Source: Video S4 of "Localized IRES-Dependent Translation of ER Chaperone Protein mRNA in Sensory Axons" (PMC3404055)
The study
The authors culture dissociated dorsal root ganglion (DRG) neurons from adult rats, transfect them with two-reporter (bicistronic) mRNAs targeted to axons, and ask whether axons can start translation internally, without the mRNA cap.

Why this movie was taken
It is the drug-treated member of a pair. The mRNA carries mCherry first, then the viral EMCV IRES, then eGFP; both reporters are myristoylated to limit diffusion. The movie shows eGFP, the reporter placed after the IRES, in a live culture pretreated with the protein synthesis inhibitor anisomycin (150 µM, 30 min). Intensity is shown as a colour spectrum, white brightest. The white box marks the region photobleached; the arrow marks the terminal axon where signal was measured. Single confocal view, 1 frame/min, with about 2 min of baseline before the bleach; the printed clock runs from 0 to 31 min. Scale bar 50 µm.

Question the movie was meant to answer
With protein synthesis inhibited, what happens to eGFP fluorescence in the distal axon over the minutes after photobleaching?

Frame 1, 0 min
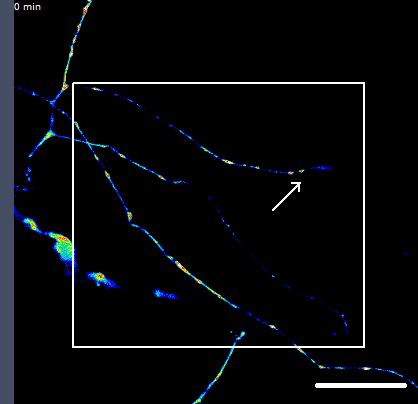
These are axons of adult rat sensory neurons carrying a reporter mRNA targeted to axons. Normally a ribosome is recruited through the mRNA's 5′ cap, but the EMCV IRES lets ribosomes load internally, so eGFP reports cap-independent translation. Myristoylation tethers eGFP to membrane, slowing its spread from elsewhere, though membrane diffusion and vesicle transport can still carry some in. Bleaching will destroy existing fluorescence so that any return must come from new synthesis, with maturation of the chromophore, or from import. Anisomycin blocks peptide bond formation on the ribosome, so it should leave mainly import, plus maturation of eGFP made earlier.

Before the bleach, the axons already hold eGFP, presumably made largely before the drug was added. It is concentrated in beads along thin shafts, probably varicosities where membrane and organelles accumulate, though local synthesis sites cannot be told apart from stored protein here. The arrowed axon keeps bright beads near its tip and ends in a faint, slightly spread terminal, possibly a growth cone. That terminal lies roughly 130 µm inside the bleach region, so unbleached eGFP from the proximal axon would have far to travel. Broader labelled structures nearby may be cell processes or swellings; their identity is unclear.

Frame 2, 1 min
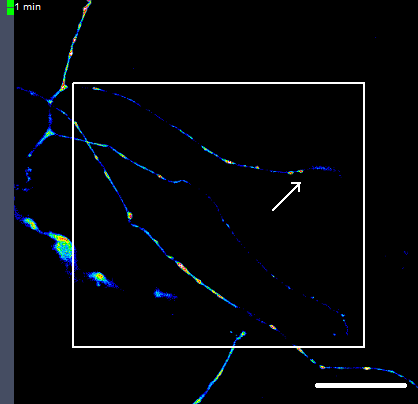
The axons are in steady state: still unbleached, they hold nearly the same amount and arrangement of eGFP as a minute ago. The two bright beads beside the arrow and the faint terminal beyond them persist without clear growth or retraction. Most beads along the other axons also keep their places, which fits varicosities holding a stable membrane pool rather than cargo in steady fast transport, which could cover tens of micrometres in a minute. Single vesicles could still pass unseen between frames. One bead in the long diagonal axon looks longer and less intense, perhaps from local redistribution of membrane or a slight focus change.

A faint link now joins the middle axon to the dim, beaded process beyond it, so these are probably one continuous axon whose thin stretch lies near the detection limit. This stability shows little spontaneous gain or loss under anisomycin, but cannot yet separate halted synthesis from slow turnover.

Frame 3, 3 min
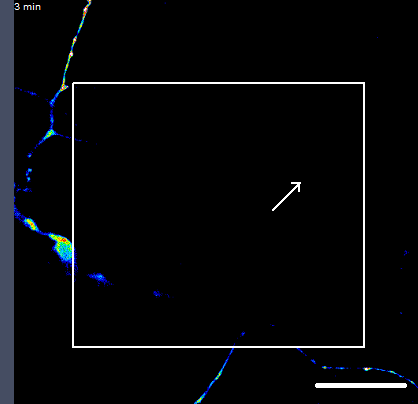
The axons in the bleached region have lost nearly all detectable eGFP fluorescence: intense light has destroyed the chromophores, leaving dark protein in place. The arrowed axon, including its two beads and terminal, is now below detection, so this is the zero point for measuring return. The loss reflects neither protein turnover nor axon retraction, and darkness alone does not show whether the axons are healthy.

The proximal axon running down toward the region keeps its bright beads, so an unbleached eGFP supply remains nearby. Some fluorescence survives inside: the broader structures are dimmer but visible, probably because they began with more eGFP or bleached incompletely. A faint stub of the middle axon reaches about 10 µm inside the edge; it could be residual or early entry from the unbleached side. Axon segments just outside the edge have also dimmed, probably from stray bleaching or exchange with the bleached pool. No return is visible at the arrowed terminal yet.

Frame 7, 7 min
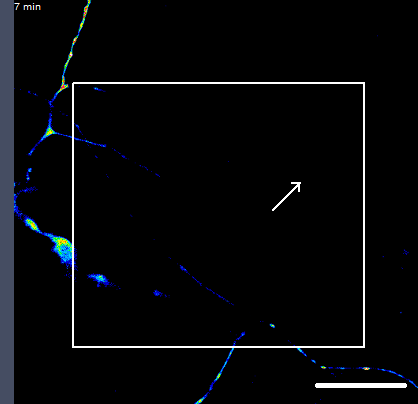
Fluorescent eGFP is returning to axon segments inside the bleached region, but not detectably to the arrowed terminal. The middle axon fits import at first: its stub lengthens from the unbleached edge to about 17 µm by 4 min, and specks reach about 50 µm by 6 to 7 min, where the front stops. At 5 min the branch point feeding it brightens by more than half for a single frame while the rest of the field changes little, perhaps a pulse of membrane cargo or a brief focus change there. Beyond the first 17 µm the axon is faint and patchy, and its far end is no dimmer than the stretch behind it, so this is not a simple diffusion gradient.

The long diagonal axon is less simple still. A bead about 18 µm inside the far edge brightens steadily, and a stretch roughly 45 to 75 µm inside reappears within a minute or so with no continuous visible path from either edge. Import through thin, undetectable stretches, maturation of older eGFP, reversible recovery of bleached chromophores or incomplete inhibition could all contribute.

These axons evidently remain continuous after bleaching. The contrast between partly refilled shafts and the still-dark terminal is what blocked synthesis with slow import predicts, but it is early.

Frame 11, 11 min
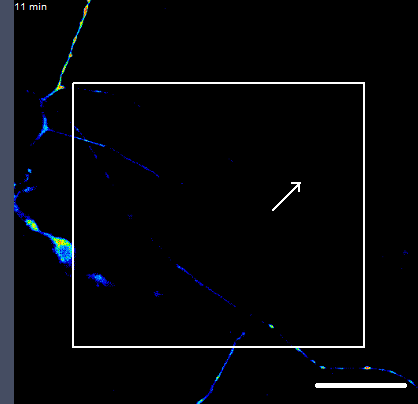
The axons keep refilling their shafts with fluorescent eGFP, but 8 to 9 minutes after the bleach none is detectable at the arrowed terminal. The middle axon's visible front is still about 50 µm inside the edge. Behind it scattered specks become a nearly continuous line, and the outer stretch, about 36 to 47 µm in, gains most, ending brighter than the 18 to 35 µm stretch nearer the supply. Diffusion from the edge alone would not fill the far part more than the middle; eGFP may be held in a thicker segment there, or delivered by vesicles.

The long diagonal axon now shows a chain of faint spots leading from the near edge toward its reappeared stretch, probably marking a thin, continuous axon. Among them the large varicosity at its bend begins to regain eGFP. Its bead near the far edge no longer brightens clearly.

Outside the region, the lower side branch of the branch point loses nearly all detectable eGFP between 7 and 9 min. The branch point then dims, narrows and shifts about 3 µm, and the link to the proximal axon thins below detection for a stretch at 8 to 10 min before partly refilling, while its kink is drawn 4 to 5 µm sideways where a fine process crosses it. Retraction of the side branch or a change of tension is likely, though draining or a focus change could contribute. The broad structures inside dim rather than recover, giving no sign of resupply by synthesis there.

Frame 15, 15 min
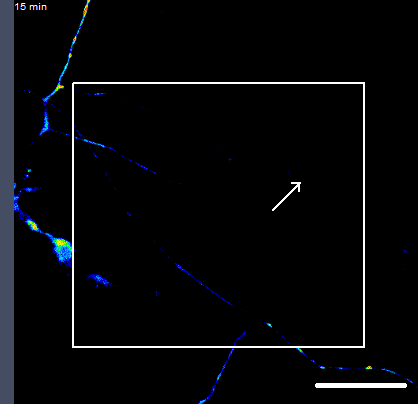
Anisomycin-treated axons are regaining eGFP more slowly, and about 12 to 13 minutes after the bleach the arrowed terminal shows almost none. The middle axon's front has not passed about 50 µm; its first 20 µm or so and its outer stretch look slightly fuller, with a dimmer stretch between. The varicosity at the diagonal axon's bend keeps gaining, while the returned stretch beyond it is close to a plateau.

The uppermost axon, which ran unbroken to the arrowed terminal before the bleach, holds a slightly longer segment just inside the edge, with a few specks trailing beyond it. A spot roughly 40 µm short of the terminal persists at a former bead. A fainter one, seen at 13 and 15 min, lies where the first of the two terminal beads was; it is at the detection limit, and sparse import, maturation and residual synthesis could all produce it.

Unbleached beads in the proximal axon dim a little and the fainter broad structure inside fades almost away, so exchange or repeated imaging is probably not being offset by new eGFP. The link above the branch point refills and its kink begins to return. The shafts keep their paths apart from micrometre-scale shifts, arguing against collapse as the reason for the dark terminal.

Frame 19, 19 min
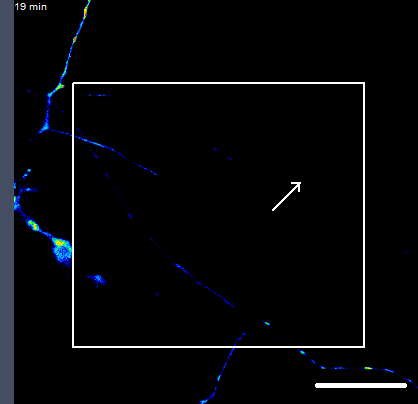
Most returning shafts under anisomycin have reached a near-plateau, and about 16 to 17 minutes after the bleach the arrowed terminal shows no detectable eGFP. The middle axon's front stays about 50 µm inside the edge, and the shaft behind it no longer fills clearly. The long diagonal axon's returned stretch likewise fails to gain, although the varicosity at its bend is slightly brighter.

The main change is in the axon leading to the terminal, where a sparse row of specks grows around the spot 40 µm short of the arrow, on stretches that were brightest before the bleach. Much of the shaft nearer the supply is still dark, so slow import in vesicles, late maturation and residual synthesis all remain possible.

Beads in the proximal axon and beyond the far edge keep fading, while the rounded body outside the region hardly dims. Uniform imaging bleaching therefore does not easily explain all the loss, and exchange with the dark shafts probably contributes. The diagonal axon's bead near the far edge has begun to slide inward, by about 2 µm, perhaps a varicosity or its organelles moving. The kinked link at the branch point straightens by a few micrometres and is continuous again, so an import route remains open.

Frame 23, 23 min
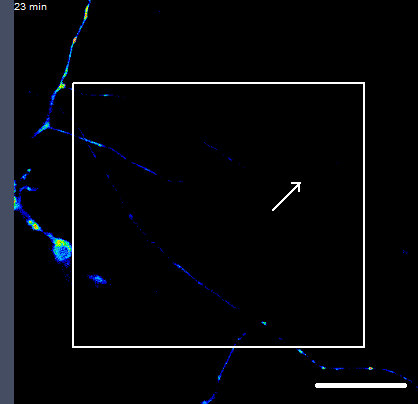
Anisomycin-treated axons still gain a little eGFP in places, but 20 to 21 minutes after the bleach the arrowed terminal is dark again after a single faint speck at 20 to 22 min, seen at the first of its two former beads. A bead in the uppermost axon, about 18 µm inside, brightens step by step. The middle axon holds specks out to nearly 65 µm, past its old front, and the long diagonal axon's chain of spots is more complete, with its bend varicosity brightest at 22 min. The whole field, including unbleached structures, brightens briefly in that frame, so a small focus change explains part of the gain.

The row of specks 30 to 50 µm short of the arrow is longer and more line-like, showing that this part of the arrowed axon is intact and slowly regaining eGFP. Its source could be import, late maturation or residual synthesis.

The diagonal axon's bead near the far edge slides about 1.5 µm further inward. At the branch point, the link pulls out into a nearly straight line, probably under changed tension, and remains continuous. At the field margin, the process that joins the rounded body brightens markedly, so not every unbleached structure is fading; eGFP may be arriving along it, or it may be moving into focus.

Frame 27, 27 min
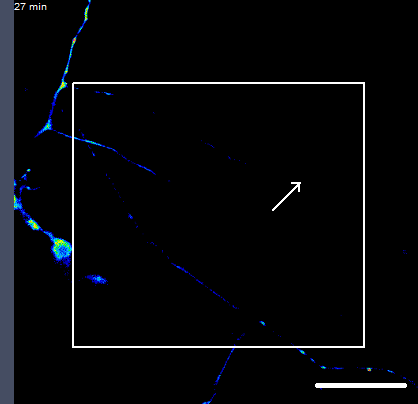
Axons under anisomycin now mostly redistribute the little eGFP they have regained, and 24 to 25 minutes after the bleach the arrowed terminal shows none, apart from one speck at its first former bead at 25 min. The middle axon fills more evenly across the edge and through its first 20 to 25 µm, while its solid front stays near 50 µm and the specks beyond flicker down to one. That fits tethered eGFP spreading slowly from the unbleached side over the first part, though the outer stretch, 35 to 45 µm in, remains brighter than the part between. The bead in the uppermost axon gives way to a longer, dimmer segment, perhaps because its membrane pool spread or the varicosity changed shape.

The row of specks short of the arrow is slightly fainter and more broken in this frame, but it now includes a patch closer to the terminal, so eGFP along the arrowed axon is being held or extended rather than lost. The diagonal axon's bead near the far edge stops sliding, and its bend varicosity keeps its slow gain.

The nearly dark terminal is what blocked translation predicts, although this culture alone cannot show that untreated axons would recover.

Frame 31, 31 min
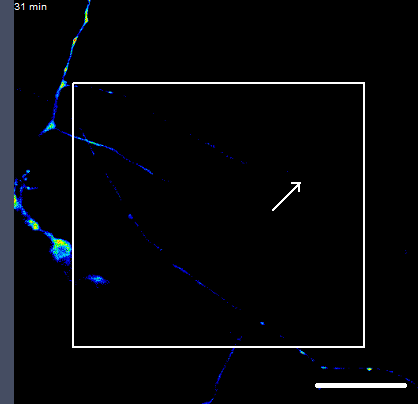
Axons under anisomycin end the recording with very uneven eGFP recovery. About 28 to 29 minutes after the bleach, the arrowed terminal has regained almost none: a single faint speck, present in each minute from 28 to 31, marks the first of its two former beads at about a tenth of that bead's former peak, while the second bead and the spread tip stay dark. Because it recurs in one place, it is probably real return, but far too little to count as recovery.

The row on the arrowed axon short of the terminal is at its fullest, still under about a tenth of its former brightness. The diagonal axon's stretch and bend varicosity hold about 15%. By contrast the middle axon's first 17 µm is back to roughly 70%, while its front remains near 50 µm. This strong recovery near the supply and weak return farther in favours import as the main source near the edge; the thin return deep in the region could also be late maturation or residual synthesis.

The whole field brightens at 28 to 30 min and falls again, which points to focus rather than a burst of eGFP. The branch point shifts 2 to 3 µm toward the bleached region, probably under changed tension, and stays connected.

Blocked synthesis with limited import best explains the nearly dark terminal. Because anisomycin stops ribosomes however they were recruited, this result alone cannot demonstrate IRES-driven initiation; that needs untreated axons and IRES controls.

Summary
Adult rat sensory axons carry an axon-targeted mRNA whose EMCV IRES can load ribosomes without the cap, so eGFP reports internal initiation. Myristoylation tethers eGFP to membrane and slows its import. Anisomycin blocks elongation, leaving mainly import and the maturation of older protein.

At 0–1 min the axons held stable, beaded eGFP, presumably made mostly before treatment. By 3 min the bleach had removed nearly all fluorescence inside the region, including the arrowed terminal. By 7 min shafts near the edges were regaining eGFP. The middle axon's front reached about 50 µm and stopped; its first 17 µm kept filling to roughly 70% of its former brightness, and a stretch near the front filled more than the part behind it, which simple diffusion does not predict. A stretch of the long diagonal axon returned early and levelled off near 15%, while the varicosity at its bend rose slowly to a similar fraction. Specks on the arrowed axon, 30–50 µm short of the terminal, increased from about 15 min to 31 min but stayed under about a tenth. The terminal stayed almost dark. The proximal axon and segments beyond the far edge dimmed, more than the rounded body beside the region did, and one process at the field margin brightened.

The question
With synthesis inhibited, the terminal axon loses its eGFP at the bleach and regains almost none for 28–29 minutes. The 0 min frame shows the beads and terminal, and 3 min shows their loss. A speck at the first former bead appears on and off from 13 min and in every frame from 28 to 31 min, at about a tenth of the bead's former peak; the second bead and the tip stay dark, though a modest return of the originally faint tip would fall below display sensitivity. Elsewhere, recovery is strong next to one edge and weak deeper in.

The movie answers clearly for this terminal. It answers only partly why: blocked translation with limited import fits best, but poor axon health or weak residual synthesis remain possible. In the paired untreated movie, a terminal regains eGFP at its tip by about 10 min and the axon lengthens, although its bleach was less complete and it is a single axon. Neither movie alone shows that the IRES drives initiation.

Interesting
First, the diagonal axon regains eGFP well inside the region, before any continuous path is visible, and stretches from about 55 to 135 µm along it return a similar fraction, roughly 12–17%, rather than falling off from the edges. Thin-shaft import, chromophore maturation, reversible dark states (a known complication of GFP bleaching, PMC4169462) or residual synthesis could explain it. Dark states alone do not, because equally bright terminal beads stayed dark. Bleaching fixed axons would test dark-state recovery; bleaching flanking segments repeatedly would test import; a photoconvertible reporter would separate old from new protein.

Second, a bead on that axon slides about 6 µm away from the far edge, mostly between 13 and 24 min, and then stops, while beads just outside barely move, arguing against stage drift. It may be a varicosity drifting slowly or changing shape. It can be followed in every frame, so it is the same bead. Faster imaging with membrane and mitochondrial markers, with and without microtubule drugs, would test this.

Third, the branch point's lower side branch fades to a stub between 7 and 9 min. The link above it then kinks sideways by 4–5 µm where a fine process crosses, and straightens by about 21–23 min as the branch point swings back. Retraction of the branch and a pull from the crossing process could have altered tension, though eGFP loss could mimic retraction. Confidence is moderate for the movement and low for the cause; a membrane dye and myosin inhibition would help.

